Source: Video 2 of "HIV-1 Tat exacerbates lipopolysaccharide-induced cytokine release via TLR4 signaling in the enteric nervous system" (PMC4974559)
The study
The authors use transgenic mice in which doxycycline chow induces Tat from a GFAP-selective promoter (Tat+), and Tat− controls fed the same chow. Some mice also got LPS (50 µg/mL) in drinking water for one week. Gut inflammation and motility were examined.

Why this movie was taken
It belongs to the colonic motility test. The whole colon, still holding its natural fecal pellets, is cut out, pinned by the mesentery at the oral and anal ends in an illuminated bath of oxygenated Krebs solution at about 35.5 °C, and filmed by a video motility monitor. There is no fluorescent marker; it is a single greyscale view, with a numbered ruler (1 to 5, probably cm) below the tissue. Recordings were 30 min; the frame interval and the portion shown are not given. The caption does not say whether this colon is Tat− or Tat+, or LPS-treated, nor which end is anal.

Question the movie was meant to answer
What happens to the position of the natural pellets, and to the shape of the colon wall, during the recording?

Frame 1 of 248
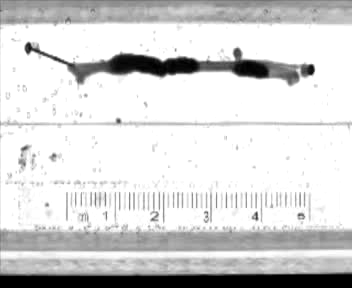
The isolated mouse colon is a self-contained motor: even without the brain or spinal cord, its enteric nervous system can drive the circular and longitudinal smooth muscle, with interstitial cells of Cajal adding pacemaker rhythm. In other preparations, a pellet stretches the wall and stimulates the mucosa. Sensory neurons then recruit excitatory motor neurons on the oral side (acetylcholine, tachykinins) and inhibitory ones on the anal side (nitric oxide, purines), so the muscle squeezes behind the pellet and relaxes ahead of it. Enteric glia, which express GFAP, surround these neurons. Glial Tat or LPS could therefore disturb the circuit, and natural pellets test whether it still propels.

Here the colon spans roughly 4.5–5 cm and is loaded. Light-blocking contents distend a long stretch near the ruler's zero end, probably more than one pellet pressed together; a shorter pellet abuts it at a narrow waist, and a third lies alone toward the 5 end. Between the second and third, the empty wall has closed down to a slim, even tube about 7 mm long, consistent with resting tone or elastic recoil. One frame cannot separate active contraction from passive shape, and neither genotype, treatment nor anal direction can be read from it.

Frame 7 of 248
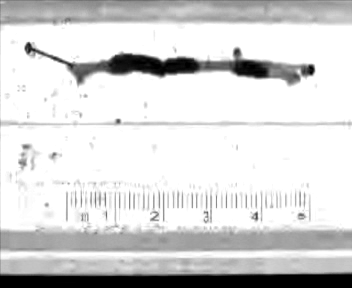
The colon holds its load without propelling it over this short interval. All three dark masses keep their places against the ruler, the waist between the abutting pellets persists, and the empty tube before the lone pellet neither closes nor widens. The muscle is therefore probably between propulsive contractions, with steady tone keeping the wall snug around the contents. In other isolated mouse colons, motor complexes recur anywhere from about every 30 s when natural pellets are present (PMC4021129) to once every few minutes (PMC7040375). A short quiet stretch is therefore expected even in a healthy circuit and does not by itself point to Tat or LPS damage.

The wall beside the large mass, toward the zero end, looks slightly more uneven in the later frames, but this appears in one step as image compression changes across the whole view, so I would not call it a contraction. With the frame interval unknown, the length of this pause cannot be stated.

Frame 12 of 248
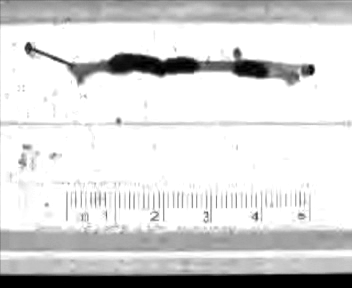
The colon is still in its quiet phase, and no propulsive contraction has formed. All three dark masses keep their positions against the ruler, to within a fraction of a millimetre, and the narrow waist and the empty tube are unchanged. No constriction ring appears behind any mass and no stretch of wall widens ahead of one, which are the paired signs a peristaltic reflex would show. The faint reshaping at the cut end near the 5 mark, beyond the lone pellet, comes with a one-step refresh of image detail, so it is not good evidence of muscle shortening.

The distended wall has presumably been stretched throughout, so stretch alone is not producing visible transport at this moment. The sensory neurons may have adapted to a constant load, or inhibitory motor neurons may be holding the muscle back between motor complexes, as reported in other mouse colons. Stillness this brief cannot separate these from a weakened circuit.

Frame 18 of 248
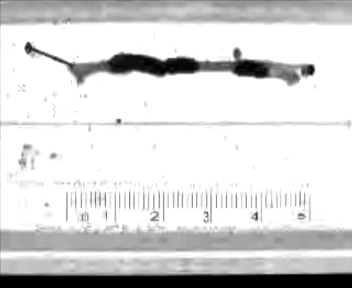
The colon stays quiet: neither muscle layer shortens enough to move its load. The three pellet masses hold their places against the ruler, and the empty tube keeps its width, so the circular muscle has formed no squeezing ring. The spacing between the masses is also constant, which argues against appreciable longitudinal shortening in the mid-colon, although the pinned ends would restrain shortening of the whole organ.

Pacemaker activity from the interstitial cells of Cajal may well continue underneath. In other mouse colons it can produce shallow ripples that do not carry pellets, and ripples that small could be lost at this resolution. What is missing is a coordinated neural burst strong enough to drive transport. The loose tissue at the cut end near the 5 mark again looks slightly different, but only in step with an image refresh, so it does not show contraction.

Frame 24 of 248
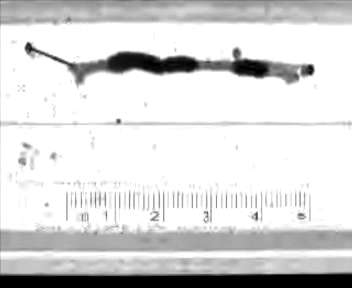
The colon makes its first brief movement, a wall excursion that starts near the zero end and is already subsiding by the end of the interval. The empty tube there bows away from the ruler by about 0.5 mm. The large mass lifts by nearly as much, and the abutting pair slips about 0.5 mm toward the zero end. The wall tag beside the lone pellet follows by only about 0.1–0.2 mm. The movement builds and fades over several frames while the pins and ruler stay fixed, so it is not an image refresh.

A small, transient muscle event is the likeliest cause. A bow between fixed ends means that this segment is briefly compressed or slack. Longitudinal muscle activity elsewhere along the colon, or relaxation ahead of the load, could produce that and let the pair slip back. In other mouse colons, a short retrograde slip often precedes the ring contraction that moves a pellet (PMC7040375). Passive settling in the bath is possible but would not readily explain the prompt return.

Here no advance follows. The lone pellet barely moves, the empty tube ahead of it has not clearly narrowed, and no squeezing ring forms. This looks like weak motor activity that has not become peristalsis.

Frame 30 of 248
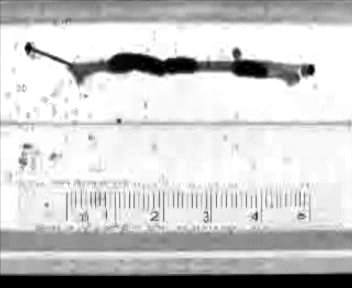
The colon finishes its small excursion and returns to rest without propelling anything. The bowed tube near the zero end straightens first, and the large mass and the waist settle about 0.2–0.3 mm back toward the ruler within the first two or three frames. By the end, the pair and the waist are close to where they lay before the excursion. Along the colon's axis no mass has advanced, and the empty tube before the lone pellet keeps its width.

The return is gradual and comes before the large image refresh later in the interval, so it is real mechanical recovery. Muscle tone has probably eased, letting the wall recoil, although passive settling cannot be excluded. A rise and fall that stays near the zero end fits a weak motor burst that failed to spread or to grip the load. The slightly sharper notch seen late appears with the refresh, so it is not evidence of circular muscle tightening. The enteric circuit has still produced no visible contraction on one side of a pellet with relaxation on the other.

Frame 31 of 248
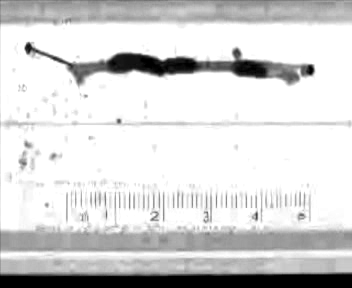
The colon does not move its load over this single-frame step, and no contraction forms. All three pellet masses keep their places against the ruler, the notch between the abutting pair is unchanged, and the empty tube before the lone pellet keeps its width. The circular muscle is therefore neither squeezing behind a pellet nor visibly relaxing ahead of one.

The loaded segment holds its resting posture even though the image detail has been refreshed again, so its return toward the ruler is a stable position. The lack of further drift or spread fits a muscle at steady tone, probably still between motor complexes. One frame is too short to say anything about the strength of the enteric circuit.

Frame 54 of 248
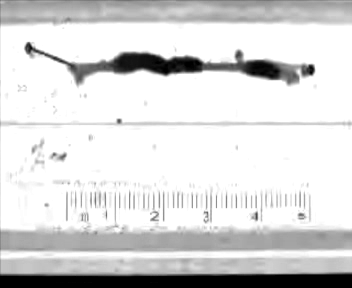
The colon has ended its pause with what looks like a propulsive contraction. The tube near the zero end bows first, by about 1 mm. The lone pellet then advances about 2.5 mm toward the 5 end, mostly in one quick step midway through the interval, and starts a frame or two before the abutting pair. A small tissue tag on the wall beside it ends only about 0.5 mm along, so the pellet has slid within the lumen rather than simply riding with the tissue.

Behind the pellet, the empty tube begins to narrow as the pellet starts to move, ends roughly a fifth to a quarter slimmer and stays that way. It also lengthens, but stretch at constant volume would thin it less, so circular muscle squeezing is likely. Excitatory motor neurons probably drive this, but relaxation ahead of the pellet is not clear. Because the lone pellet leads, the push on it is probably local to the tube behind it rather than handed on by the pair.

The abutting masses shift up to about 2 mm the same way, then slip back to keep about 1 mm or less, as the wall tag also recoils. Longitudinal shortening and elastic recoil therefore account for part of their movement.

If this is normal aboral transport, the 5 end is probably anal. The circuit can evidently generate propulsion, but one event does not show whether its strength or frequency is normal.

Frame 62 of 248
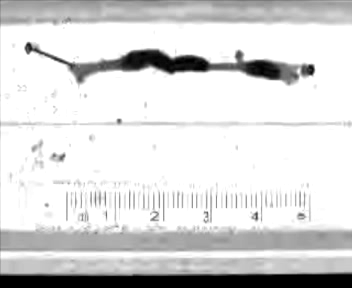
The colon is now moving the abutting pellets, with the push coming from the zero-end side. The rear of the large mass advances first and the mass arches away from the ruler. Only then does the shorter pellet ahead of it slide forward, as the arch partly flattens. Both then hold, after a net advance of roughly 1–1.8 mm toward the 5 end.

That order suggests circular muscle squeezing behind the load against resistance in front, so the stretched segment buckles before its leading pellet gives way. Longitudinal shortening may add to the bend. The wall behind follows the mass as a tapering tube, consistent with contraction or simple recoil around a smaller load; no discrete ring is visible.

The lone pellet and the wall tag barely move, so the whole colon is not being dragged. This second shift in the same direction strengthens the case that the 5 end is anal. It may continue the earlier motor event, but the unknown frame interval prevents calling its timing normal or slow.

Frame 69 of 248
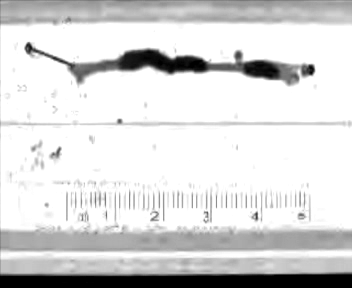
The colon has stopped advancing its load and is settling back slightly, as expected when the push from the zero-end side eases. The rear of the large mass slips about 0.4–0.7 mm toward the zero end, while the front of the shorter pellet and the lone pellet slip only about 0.3 mm. Part of this appears with an image refresh, so its speed is uncertain.

The wall tag drifts the same way by perhaps 0.2 mm, so some of the retreat is the tissue itself lengthening back as longitudinal muscle relaxes or stretched wall recoils. The larger slip at the rear suggests the circular muscle there is also holding less firmly. I would not read this as reverse peristalsis, because no constriction forms ahead of any pellet.

Most of the earlier advance is kept, and the large mass stays arched, so the arch probably does not need ongoing propulsion to persist. Friction and resting tone could hold it while the circuit pauses.

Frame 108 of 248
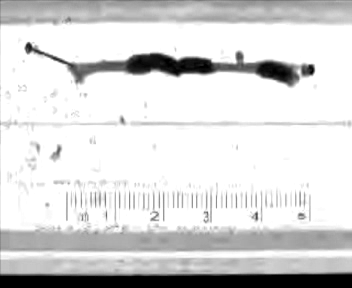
The colon makes a push that largely fails, pauses, then produces a stronger propulsive event toward the 5 end that carries all three masses. In the first, the rear of the large mass runs forward about 1 mm and the mass arches sharply, but the shorter pellet gains only about half as much and the lone pellet does not move. The arch then subsides and the rear slips back. Circular muscle behind the load probably pushed against resistance that did not give way.

The second event starts the same way, with the large mass arching and the tube behind it bowing away from the ruler. Next, the pair slides forward. The lone pellet moves last, advancing about 2.5–3 mm to the cut end and staying there, not yet expelled. This order fits a drive that spreads from the zero end. The tube bows a second time while the lone pellet is moving, so two bursts may have followed closely.

Near the peak, the wall tag shifts more than 1 mm with the load, then returns almost fully, while the abutting pair slips back but keeps about 1.5 mm. Longitudinal shortening probably produced the reversible part. The retained part is true transport through the lumen, most likely by circular squeeze behind the load.

The empty tube behind the lone pellet ends longer and about 15% wider, suggesting that circular tone eased after the push, though trapped fluid could also widen it. The large mass lies flatter, as if resistance ahead has fallen. Repeated net advance strengthens the case that the 5 end is anal.

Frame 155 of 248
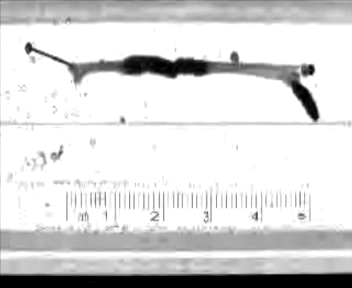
The colon expels its lone pellet through the opening at the 5 end early in the interval, so this is almost certainly the anal end and the circuit can complete an evacuation. All three masses and the wall tag first shift toward that end, the tag by about 1 mm, which fits longitudinal shortening. The pellet then slides out within a few frames. The wall it leaves narrows progressively behind it toward the opening, most likely a circular squeeze helped by elastic closure. The pellet comes to rest hanging at the opening.

As it leaves, the push is released. The wall tag and the pair spring back orally, and the oral tube bows. The emptied anal wall, about 2.5 mm wide just after the pellet passes, then reopens to about 3 mm near the opening. The circular muscle there has probably relaxed, although retained fluid or flattening could also widen it.

The two remaining masses do not follow. Later the oral tube bows again and the pair slips back a further 1 mm or so, then recovers about half of it. They end about 1 mm oral to where they began, as does the wall tag, so they mostly ride with the recoiling or relaxing wall. This second bow is not followed by net transport. In other mouse colons, a single motor complex rarely clears a pellet (PMC7040375), so failure of the next one to follow does not show whether motility is normal.

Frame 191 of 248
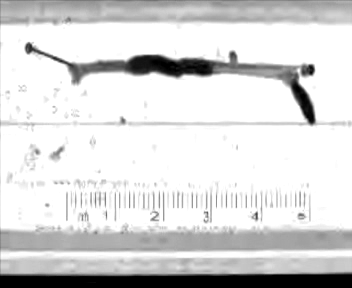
The colon goes through two motor cycles on the remaining pair, separated by a quiet spell, and each gains a little ground. In both, the oral tube first bows away from the ruler by more than 1 mm while the pair slips back about 0.8–1 mm. As the tube straightens, the large mass arches, its rear moves forward, and the shorter leading pellet moves last. The first cycle nets about 0.4 mm. Over the interval, the pair ends roughly 0.8–1 mm closer to the anal end.

The wall tag moves orally with each bow by about 0.3–0.4 mm, less than half as far as the pair, and ends about 0.35 mm oral to its start. The tissue has therefore not carried the load forward; the pellets have slid through the lumen. Circular muscle squeezing behind them probably supplies the thrust, although no discrete ring is visible. The backward slip may be relaxation before the squeeze, as described in other mouse colons (PMC7040375), or slack from longitudinal muscle activity.

The two bows begin about 24 frames apart, much like the gap from the previous bow. That regularity suggests a neural rhythm such as the colonic motor complex rather than chance movement, but the frame interval is unknown.

The repeated buckle-then-advance order suggests that the leading pellet still meets friction or wall resistance. The anal wall ahead remains pale and open, and widens slightly next to the pair, compatible with relaxation. Whether the latest advance will be kept is not yet clear.

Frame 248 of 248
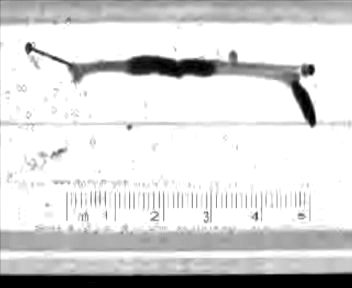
The colon keeps cycling on the remaining pair but gains little more, and the pair is not evacuated. The advance left open in the last note is completed within the first few frames and kept. Two more bows of the oral tube follow at the same spacing, about 21–26 frames. In the first, the pair hardly slips back and afterwards creeps forward by about 0.5 mm. In the second, it slips back about 0.7–1 mm and roughly regains its place, without a clear buckle-then-advance. By the end, its front is only about 0.5 mm further anal, the large mass has flattened out of its arch, and the wall tag is essentially in place.

The persistent rhythm suggests that the enteric pattern generator is still firing, while the grip or thrust on the load is too weak to give much net transport. Bowing is therefore not a reliable sign of a completed push. A weak motor complex, or longitudinal activity without enough circular squeeze, could explain this. Passive slack alone would not readily recur so regularly.

The emptied anal wall stays pale and open, and widens a little just ahead of the pair, so no narrowing there blocks it. Overall, this colon expelled one of three visible masses. Partial emptying within 30 min is the commonest outcome in normal isolated mouse colons (PMC4021129), so without a comparison colon this cannot be called normal or impaired.

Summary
This isolated colon transports pellets without input from the brain or spinal cord, in brief bursts separated by pauses. Its enteric neurons presumably coordinate circular and longitudinal muscle, although the movie shows only the mechanical result. Apart from a small, reversible bow of the oral tube near frame 22, nothing moved until about frame 40. Near frame 43 the tube bowed, and the lone pellet then slid about 2.5 mm toward the 5 end. Near frames 56 and 70 the large mass arched: the first push moved the abutting pair, the second mostly failed. At frames 87–98 a stronger event carried all three masses forward and brought the lone pellet to the cut end. At frames 113–116 it was expelled, and the wall narrowed behind it and then reopened. The oral tube then bowed at a steady spacing of 21–26 frames (peaks near 116, 137, 160, 185, 206 and 232), with small net gains by the pair in some cycles and none in others. Retained advance beside a wall tag that did not keep moving anally indicates transport through the lumen, while reversible shifts shared with the tag fit longitudinal shortening and recoil.

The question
The movie answers this clearly for pellet position and partly for wall shape. The lone pellet moved stepwise to the 5 end and left the colon (frames 1, 54, 108, 113–116), so that end is almost certainly anal. The abutting pair kept together and finished 3–4 mm further anal, not expelled (frames 1 and 248). The oral tube bowed and straightened repeatedly, and the loaded wall arched and flattened. The tube behind the lone pellet narrowed by frame 54 and partly rewidened by frame 108, and the emptied anal wall stayed about 3 mm wide. No discrete contraction ring was resolved. Real time, genotype, LPS effect and normality cannot be judged.

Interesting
1. The oral tube bows rhythmically, and after expulsion the spacing is regular. This resembles the colonic motor complex. If the 248 frames evenly span the 30 min recording, the period would be nearly 3 min, but that is a guess. Reported intervals run from about 30 s in loaded colons (PMC4021129) to several minutes (PMC7040375). I am confident of the rhythm, moderately so that it is neural. Hexamethonium, which stops pellet propulsion in such colons (PMC4021129), and a known frame interval would test it.

2. The loaded segment buckled before its leading pellet advanced (frames 54–62, 157–167 and 181–191), and at frames 70–74 the buckling brought little advance. Resistance from friction or incomplete descending inhibition may limit transport. I am confident of the order, less of the cause. Diameter maps with intraluminal pressure, with and without nitric oxide synthase or P2Y1 blockers, would test this.

3. The emptied anal wall stayed open rather than closing like the earlier inter-pellet tube, and the wall tag ended about 0.9 mm oral to its start. Sustained inhibition could relax both muscle layers there, but fluid, flattening or altered tension could do the same. Confidence is low to moderate. Tetrodotoxin, nitric oxide synthase block and force recording would help.

4. The expelled pellet looks longer and slimmer outside, about 9.5–10 mm by 2.3 mm versus about 8 mm by 3.3 mm inside, and it changes as it exits. The wall adds apparent width inside, but the opening may also mould soft content. Confidence is low. Measuring pellet water content, and repeating with rigid artificial pellets, would separate these.

